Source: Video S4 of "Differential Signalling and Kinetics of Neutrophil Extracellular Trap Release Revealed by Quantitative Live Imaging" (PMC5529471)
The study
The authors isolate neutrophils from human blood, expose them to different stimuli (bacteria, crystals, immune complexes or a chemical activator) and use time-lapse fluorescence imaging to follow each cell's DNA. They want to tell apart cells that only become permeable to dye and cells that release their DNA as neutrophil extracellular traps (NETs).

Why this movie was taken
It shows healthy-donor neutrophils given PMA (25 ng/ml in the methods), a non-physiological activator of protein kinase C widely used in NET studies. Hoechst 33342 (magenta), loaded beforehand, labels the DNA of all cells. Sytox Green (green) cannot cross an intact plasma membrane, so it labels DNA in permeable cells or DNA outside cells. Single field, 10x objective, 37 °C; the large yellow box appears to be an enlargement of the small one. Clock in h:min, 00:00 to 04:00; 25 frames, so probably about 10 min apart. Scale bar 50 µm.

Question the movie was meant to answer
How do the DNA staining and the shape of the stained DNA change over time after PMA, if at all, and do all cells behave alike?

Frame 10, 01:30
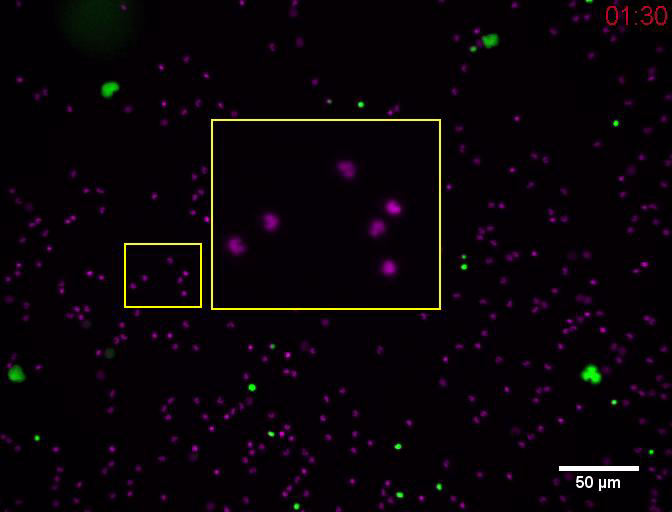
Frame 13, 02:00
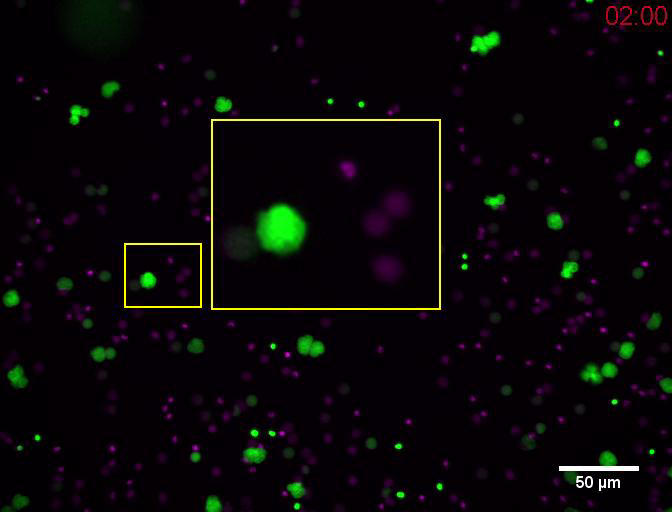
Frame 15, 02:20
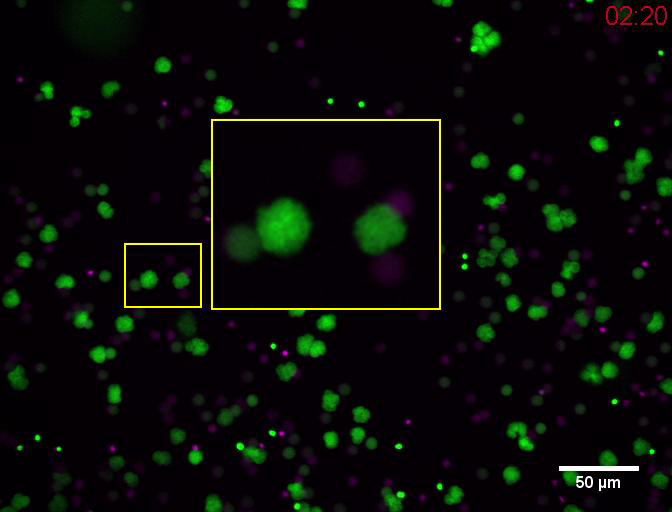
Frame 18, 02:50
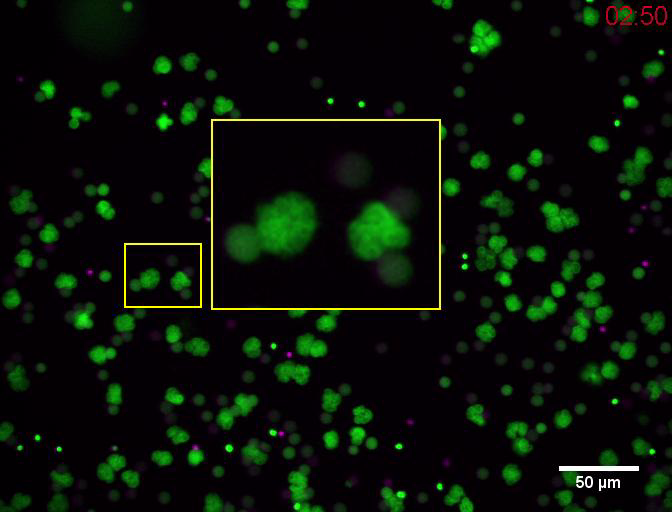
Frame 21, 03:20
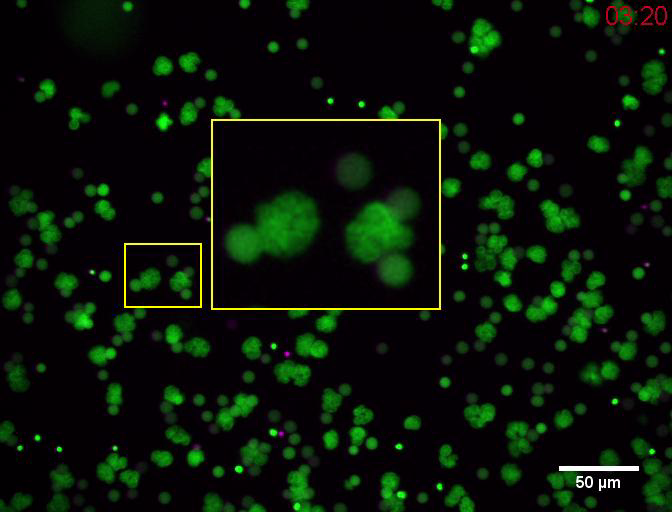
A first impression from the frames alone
One broad, diffuse DNA cloud appears abruptly and almost vanishes within about 20 min. Seen: at 02:20 a large, dim, mottled Sytox-positive body appears. It is weaker and more diffuse at 02:30 and nearly gone by 02:40, while the bodies beside it stay sharp and in place. Nearly every other ruptured body persists to 04:00. Inference: this may be the one cell in view whose DNA truly disperses, whereas the others keep it as a cell-sized mass. Stronger proteolysis of histones, weaker attachment or nuclease action could explain it. A cell lifting out of focus would look similar, although the neighbours stay sharp.

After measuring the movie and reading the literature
One released DNA cloud thins out and fades
Of 103 stationary human neutrophils seen to take up a DNA dye after a chemical trigger, only one showed a wide dim cloud of DNA that lost about three quarters of its visible signal in 20 minutes, and the movie cannot say whether that DNA spread out, broke down or rose out of focus.

Neutrophils given PMA swell their chromatin, rupture and release it as a NET. In this field the released DNA usually stays as a lobed lump to 4 h. The first reader picked out one body that did not.

The deciding tests (z-stack, raw 2-min frames, histone or nuclease labels) are not available, so the cause is open.

The event is real. A compact Hoechst-stained nucleus is present at 02:10. At 02:20 it is gone and a mottled Sytox cloud of about 210 um2 is there. With neighbours masked, its summed signal falls from 14214 to 8968 to 3868 over the next two frames and its peak from 55 to 17. The image does not shift and the lobed body beside it holds its signal, so drift, bleaching and gain changes are unlikely.

It is rare here: 1 of 103 stationary newly stained bodies, and 1 of 74 of NET size at first detection, lost over half its brightness in 20 min. The next lowest kept 0.81. Its first-frame summed Sytox is average, but spread thin and wide. Other bodies also dim slowly, to a median of 0.80 of their maximum by 04:00, so the difference may be one of degree.

I favour dispersal of loosely held chromatin below the black level of the processed video, at about 55%. Dispersal is ordinary: in Video S1 one NET spreads from 442 to 756 px while dimming, and in Video S2 one loses about 70% of its summed signal as the panel edge brightens. Against this reading, the cloud shows no clear outward growth, and spreading with conserved signal fails at frame 17. Blur with a hidden floor fits no better than plain fading in place, needs a different floor in each frame, and mild blur plus fading fits best. A rise out of focus (25%) and local breakdown (15%) therefore remain. A faint haze left in place is suggestive only.

The paper says that NET area grows by diffusion and shows it in Fig 1. Figs 3 and 4 show PMA NETs as panels and population curves, in which one lost cell would not appear. Neubert et al. describe swelling and rupture after PMA but, in the passages read, not the later fate. What is left as new is the speed in one cell. If real and common elsewhere, which is untested, end-point area counts would miss such cells. The authors' 2-min frames could show whether the cloud spreads or lifts.

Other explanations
1. The NET lifts or is carried out of focus, about 25%. For: single focal plane; defocus and dilution use the same blur model, which ties with fading. Against: sharp nucleus one frame earlier, centroid moves about 2 px at f16, possible haze left. A vertical rise is not excluded. 2. Local breakdown by nuclease or protease, about 15%. For: fading in place fits as well as blur plus floor, with mild blur plus fading best. Against: a body within about 20 px keeps its signal, so activity would have to be very local; no marker. 3. Dye loss or competition at 4 nM Sytox, about 3%. Against: the neighbour is constant while other cells burst. 4. Bleaching, drift, gain, repeated frames or compression, about 2%. Against; the summed signal rises about 14-fold on appearance, 978 to 14214.

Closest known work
Nearest: PMC5529471 (source, opened): NET DNA diffuses after release and dims over hours. Left as new: only the speed, about 20 min, in 1 of 103 bodies after PMA. PMC6138659 (Neubert 2018, opened at matching passages): PMA chromatin swelling, rupture and release; says the end-point after release cannot be determined; cloud fate not followed in the passages read. PMC13012954 (2026, opened at matching passages): release 'either as a diffuse cloud or through a membrane pore'; no vanishing in passages read. PMC10285529 (Trapalyzer, opened at matching passages): classes cloud-like DNA; no fast loss found. PMC5423591 (opened at keyword passages): live PMA comparison; nothing on fading found. PMC5496738 and PMC9959986: search listings only, not opened.

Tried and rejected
Drift: 0 px. Bleaching or gain: neighbour constant. Passing debris: the cloud replaces a resident nucleus; the three other fast-fade hits are a moving particle. Compact nucleus just before bursting as the cause: this cell ranks 11th of 103 in Hoechst peak (88th percentile), and cells with higher peaks kept their DNA. Conserved spreading alone: fails at frame 17. My earlier blur simulation, which seemed to favour dilution below a floor of 10, is not decisive once plain fading is fitted. S3 detector: hits mostly short-lived in a particle-rich field, not used. Script failures: checks.

